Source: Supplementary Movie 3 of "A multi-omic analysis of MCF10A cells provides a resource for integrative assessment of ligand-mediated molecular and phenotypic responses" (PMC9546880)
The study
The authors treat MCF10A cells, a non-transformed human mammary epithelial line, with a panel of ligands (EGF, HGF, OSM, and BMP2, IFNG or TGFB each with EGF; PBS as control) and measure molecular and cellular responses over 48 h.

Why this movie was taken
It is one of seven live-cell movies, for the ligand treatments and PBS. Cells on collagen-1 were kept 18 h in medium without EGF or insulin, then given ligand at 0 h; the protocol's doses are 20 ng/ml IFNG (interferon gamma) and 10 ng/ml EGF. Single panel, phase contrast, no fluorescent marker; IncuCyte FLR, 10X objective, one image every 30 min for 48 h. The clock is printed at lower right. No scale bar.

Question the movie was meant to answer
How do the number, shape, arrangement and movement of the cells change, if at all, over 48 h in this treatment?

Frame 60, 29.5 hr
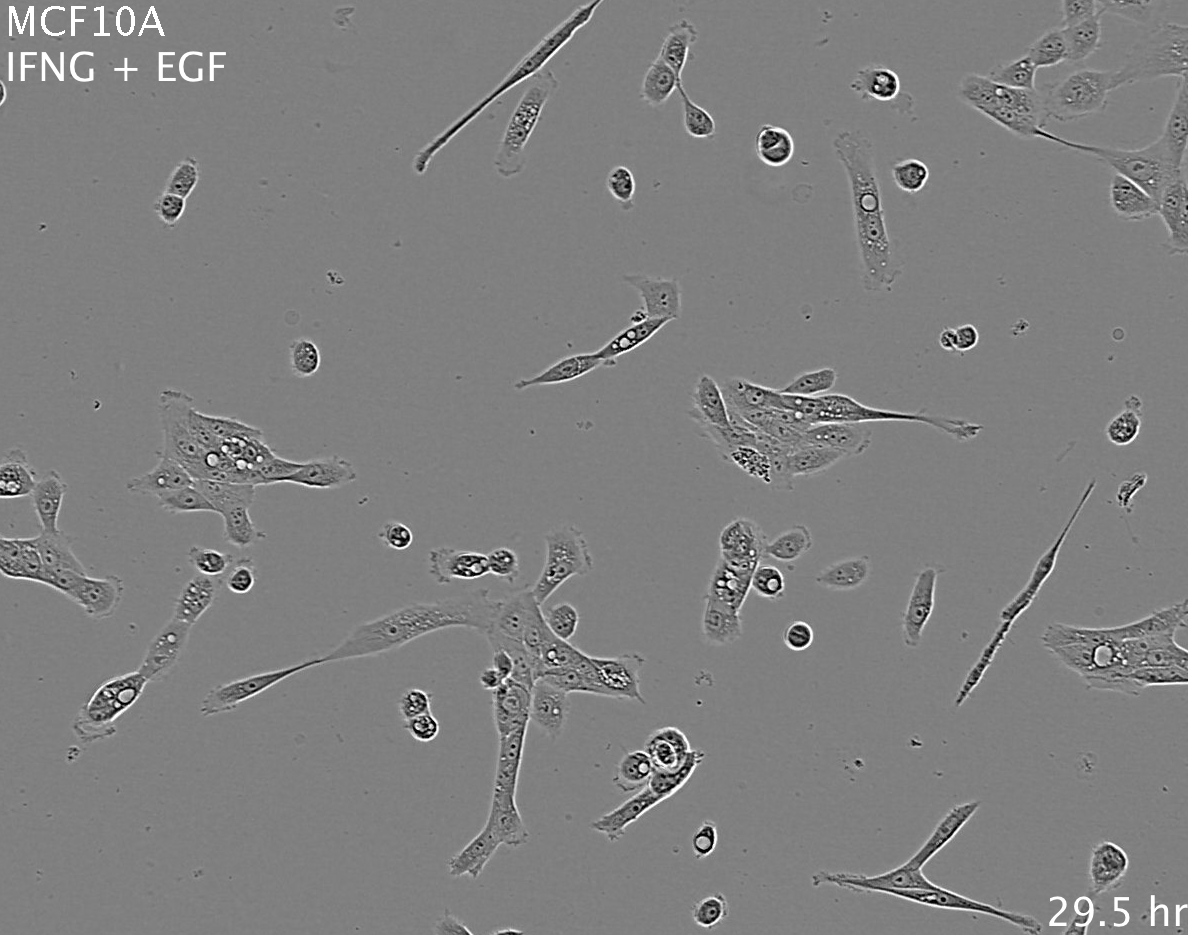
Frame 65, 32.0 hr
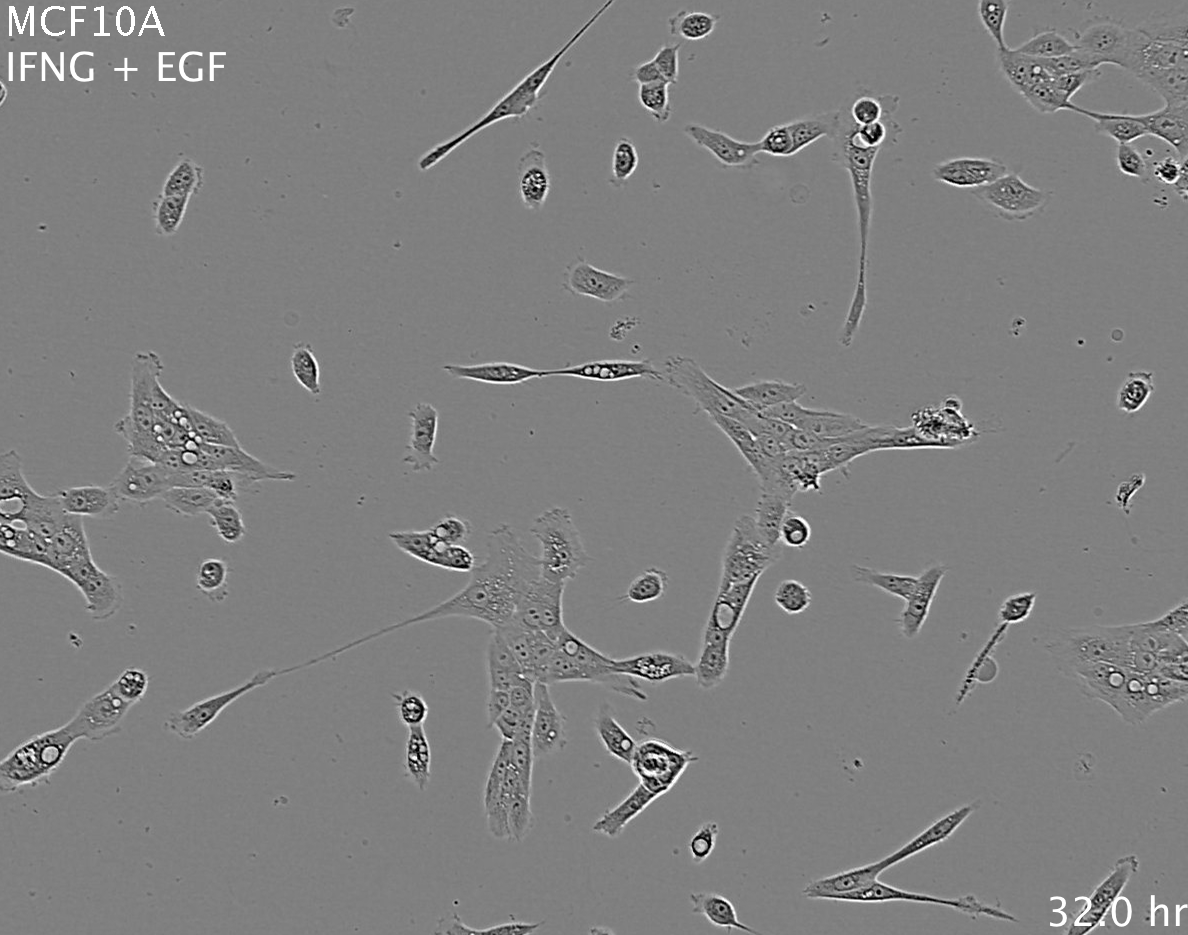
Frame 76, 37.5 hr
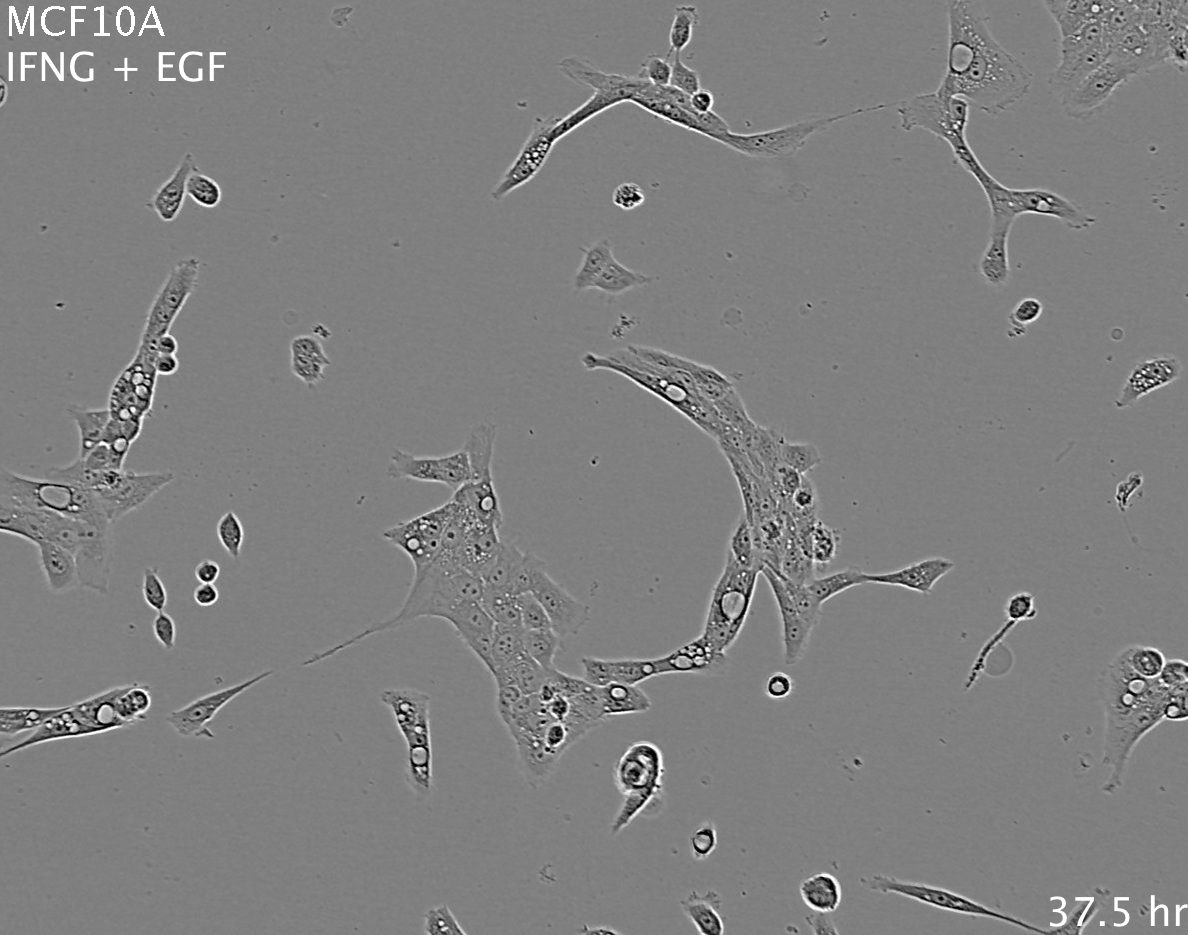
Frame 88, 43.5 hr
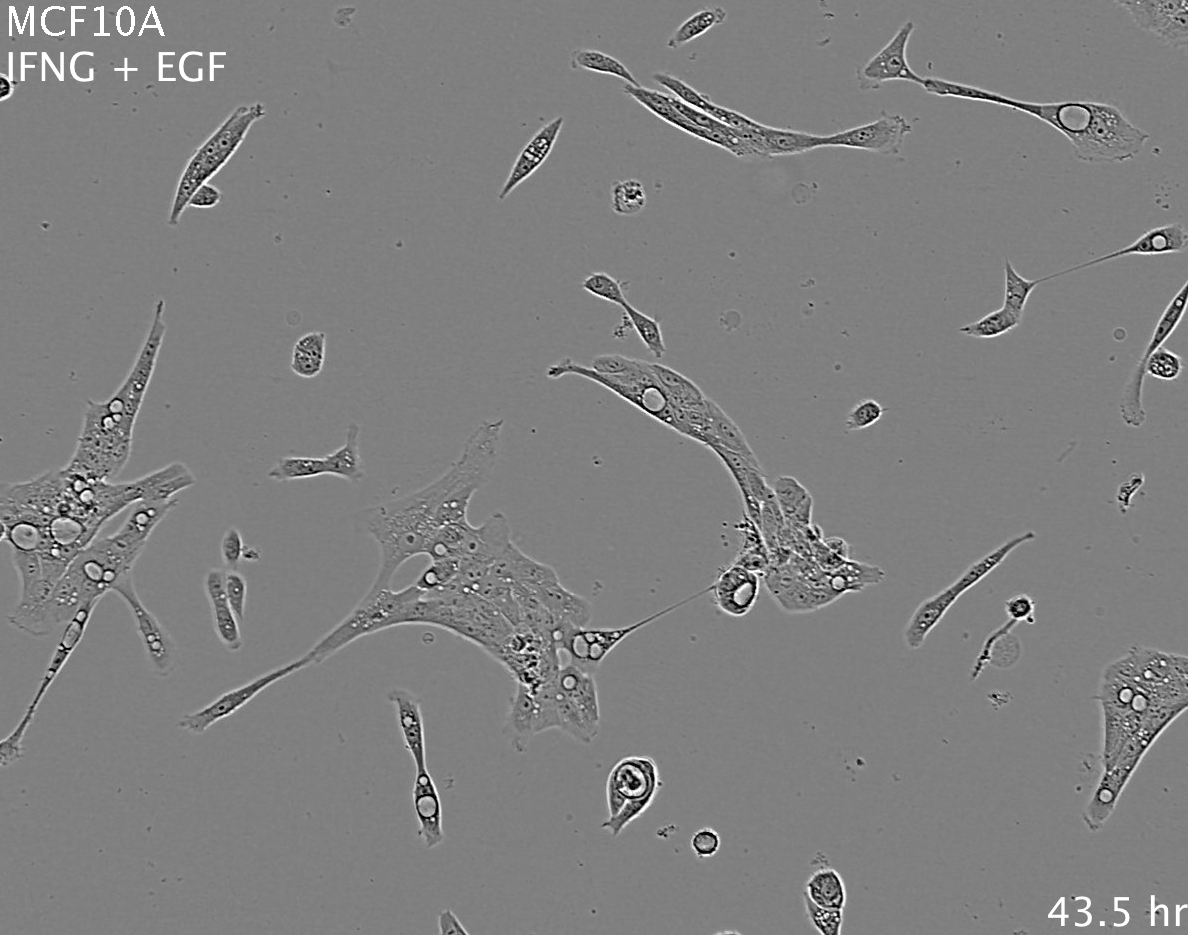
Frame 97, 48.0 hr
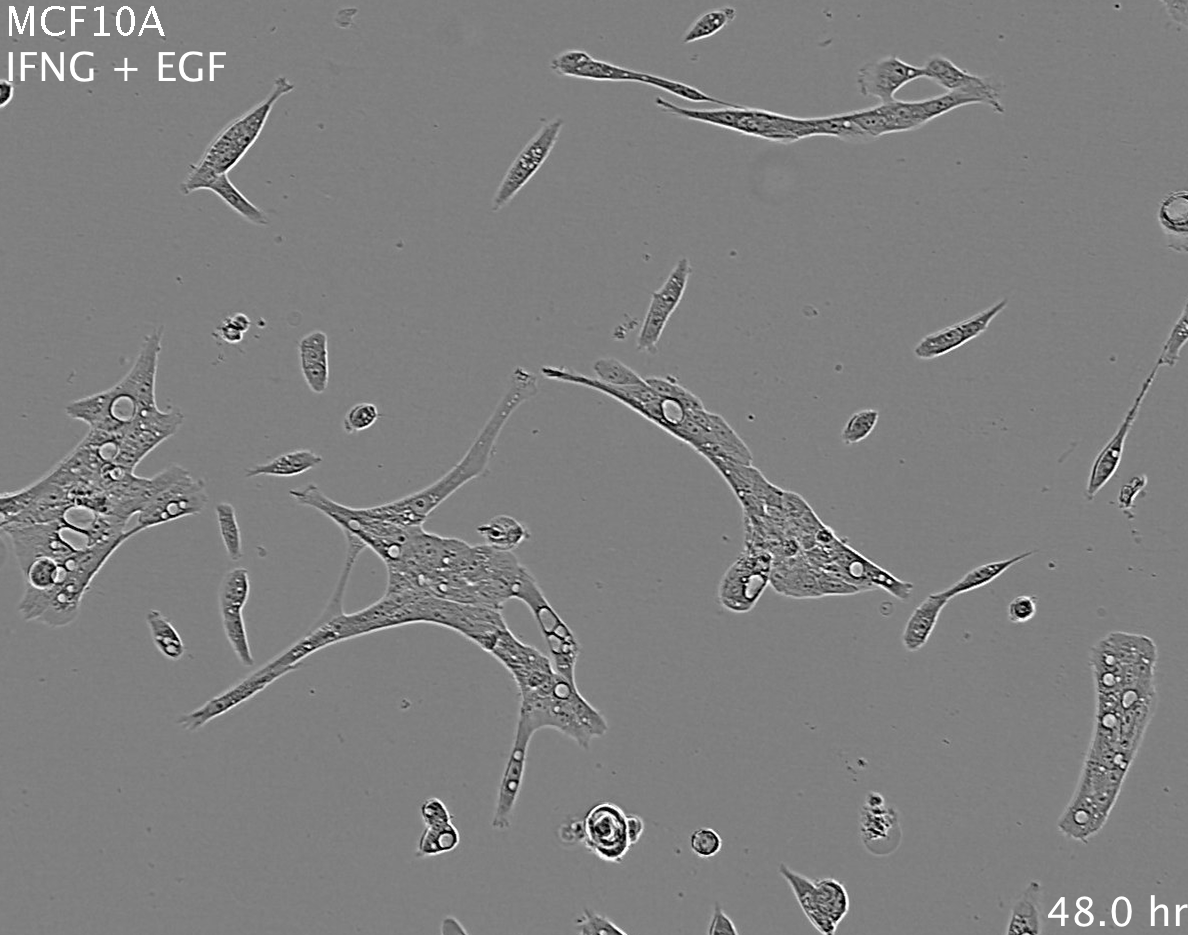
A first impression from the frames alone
Single giant vacuoles last for 14-16 h without bursting or detaching the cell. Seen: groups of vacuoles give way to one large clear vacuole. That vacuole can then be followed in apparently the same cell to 48 h, at roughly stable size, while the cell keeps its junctions and place. Established: macropinosomes and endolysosomes can fuse into large vacuoles, and in methuosis such swelling ends in detachment and rupture. Inference: this looks like a tolerated end state in which fusion and swelling have reached balance, not a step to death. An intercellular lumen or an emptied engulfment vacuole is also possible. Stability within surviving sheet members is the part the background does not explain.

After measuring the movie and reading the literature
Fused giant vacuoles persist, but some hosts round
In this film several fluid-filled bubbles inside a cell can merge into one giant bubble that lasts 12 to 16 hours without being seen to burst, but half of the six host cells followed pulled in and rounded up late, and the same lasting bubble also forms without interferon.

What cannot be settled comes first. The film has no marker, so the vacuoles' identity, their isolation from the outside, any balance of fusion and swelling, and the cells' fate after 48 h are untested. An area budget across fusion failed.

What is seen: in the strand cell three to four vacuoles become one by 32.0 h, through a waisted intermediate, and it is found in every frame to 48 h. The tip cell arrives from outside the network with three vacuoles, has one dominant vacuole by 35.5 h and absorbs its last large satellite by 40 h. Sizes are not stable: the strand vacuole goes from 325 to 523 square pixels and back to about 300; the tip vacuole grows from 217 to about 390 and is flat only in the last hours.

I then followed other conspicuous vacuoles, six in all. None was seen to burst, and five of six were kept to the end, for 12-16.5 h. One of six, at the right edge, shrank or split at about 30 h. Against the idea of a settled state, three of six hosts (strand, top right, lower) retracted or rounded between 41 and 48 h, with the vacuole intact. The lower cell partly respread; the others cannot be followed further. The six were chosen by eye, so the fractions are not rates.

Other films: an isolated PBS cell turns two vacuoles into one and holds it for 30.5 h. OSM and EGF each show one or two lasting vacuoles. Persistence therefore needs neither IFNG nor neighbours. Detected vacuoles are more numerous with IFNG+EGF (7-18 against 0-3 in four ligand films), but from one field each with a detector that undercounts.

The best account is endocytic vacuoles fusing into one that the cell can carry for hours; the origin is inferred. Rivals are an emptied engulfment vacuole, since the strand cell's precursor had touched a cell-in-cell body, and slow decline with later death, which the late rounding makes more likely than I first judged.

The source text passages, Figs 1, 2, 4 and 7 and the supplement do not report vacuoles. The nearest paper opened shows MCF-10A cells coalescing vacuoles into a giant one when suspended with actin disrupted, and losing it on reattachment; emptied engulfment vacuoles last 12-15 h in cancer cells. What remains new is formation and persistence in attached cells given no actin drug. Dextran, LAMP1 and membrane labels in replicate wells, with filming beyond 48 h, would test origin, frequency and fate.

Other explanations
1. Emptied entotic or engulfment vacuole (0.13). For: A's many-vacuoled precursor lies against a cell-in-cell body at frames 51-55; emptied engulfment vacuoles lasting 12-15 h are published. Against: the precursor already has small vacuoles at frame 50, the cell-in-cell body stays intact, and several empty vacuoles then merge.
2. Slow methuosis-like decline with death after 48 h (0.13). For: 3 of 6 hosts retract or round at 41-48 h. Against: none ruptures on film; the lower cell partly respreads by 97; rounding may also be a division attempt or ordinary movement. The film cannot decide.
3. Lumen or gap between cells (0.06). For: A and B lie among neighbours; TGFB+EGF has dark-edged loops. Against: B's cell carries its vacuoles in; the PBS cell is isolated.
4. Tracking or phase artefact (0.02). Against: continuous frame-by-frame outlines.

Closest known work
Nearest: PMC11542918 (opened). Same: MCF-10A vacuoles coalesce into one giant vacuole and cells survive. Differs: suspended cells with actin disrupted; after reattachment the vacuole breaks into smaller ones and is lost. Left as new: a giant vacuole forming and lasting 12-30 h in attached cells given no actin drug. The right-edge vacuole here may be a break-up like the published one.
PMC10669708 (opened): emptied engulfment vacuole in senescent drug-treated cancer cells persists 12-15 h, then shrinks, and cells survive.
PMC4329815 (opened): review noting vacuolization of macropinosome origin without much loss of viability.
PMC7948989 (opened): macropinocytic vacuoles linked to survival of senescent cells.
PMC10803372 (abstract only): reversible vacuolation, PIKfyve.
PMC3371038 (abstract only): IFNG drives E-cadherin internalization in T84 cells.

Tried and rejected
Threshold blob tracker lost A in most frames; replaced by hand-seeded contour fitting with every outline inspected. Automatic count misses B at frame 97, marks clock text in PBS, and its cover mask saturates on PBS noise. Area budget across fusion failed. Specificity to IFNG or to sheet members rejected by the isolated PBS cell. The first reader's 'stable size' and 'keeps its place' rejected for A. No micrometre sizes: the movie has no scale bar.

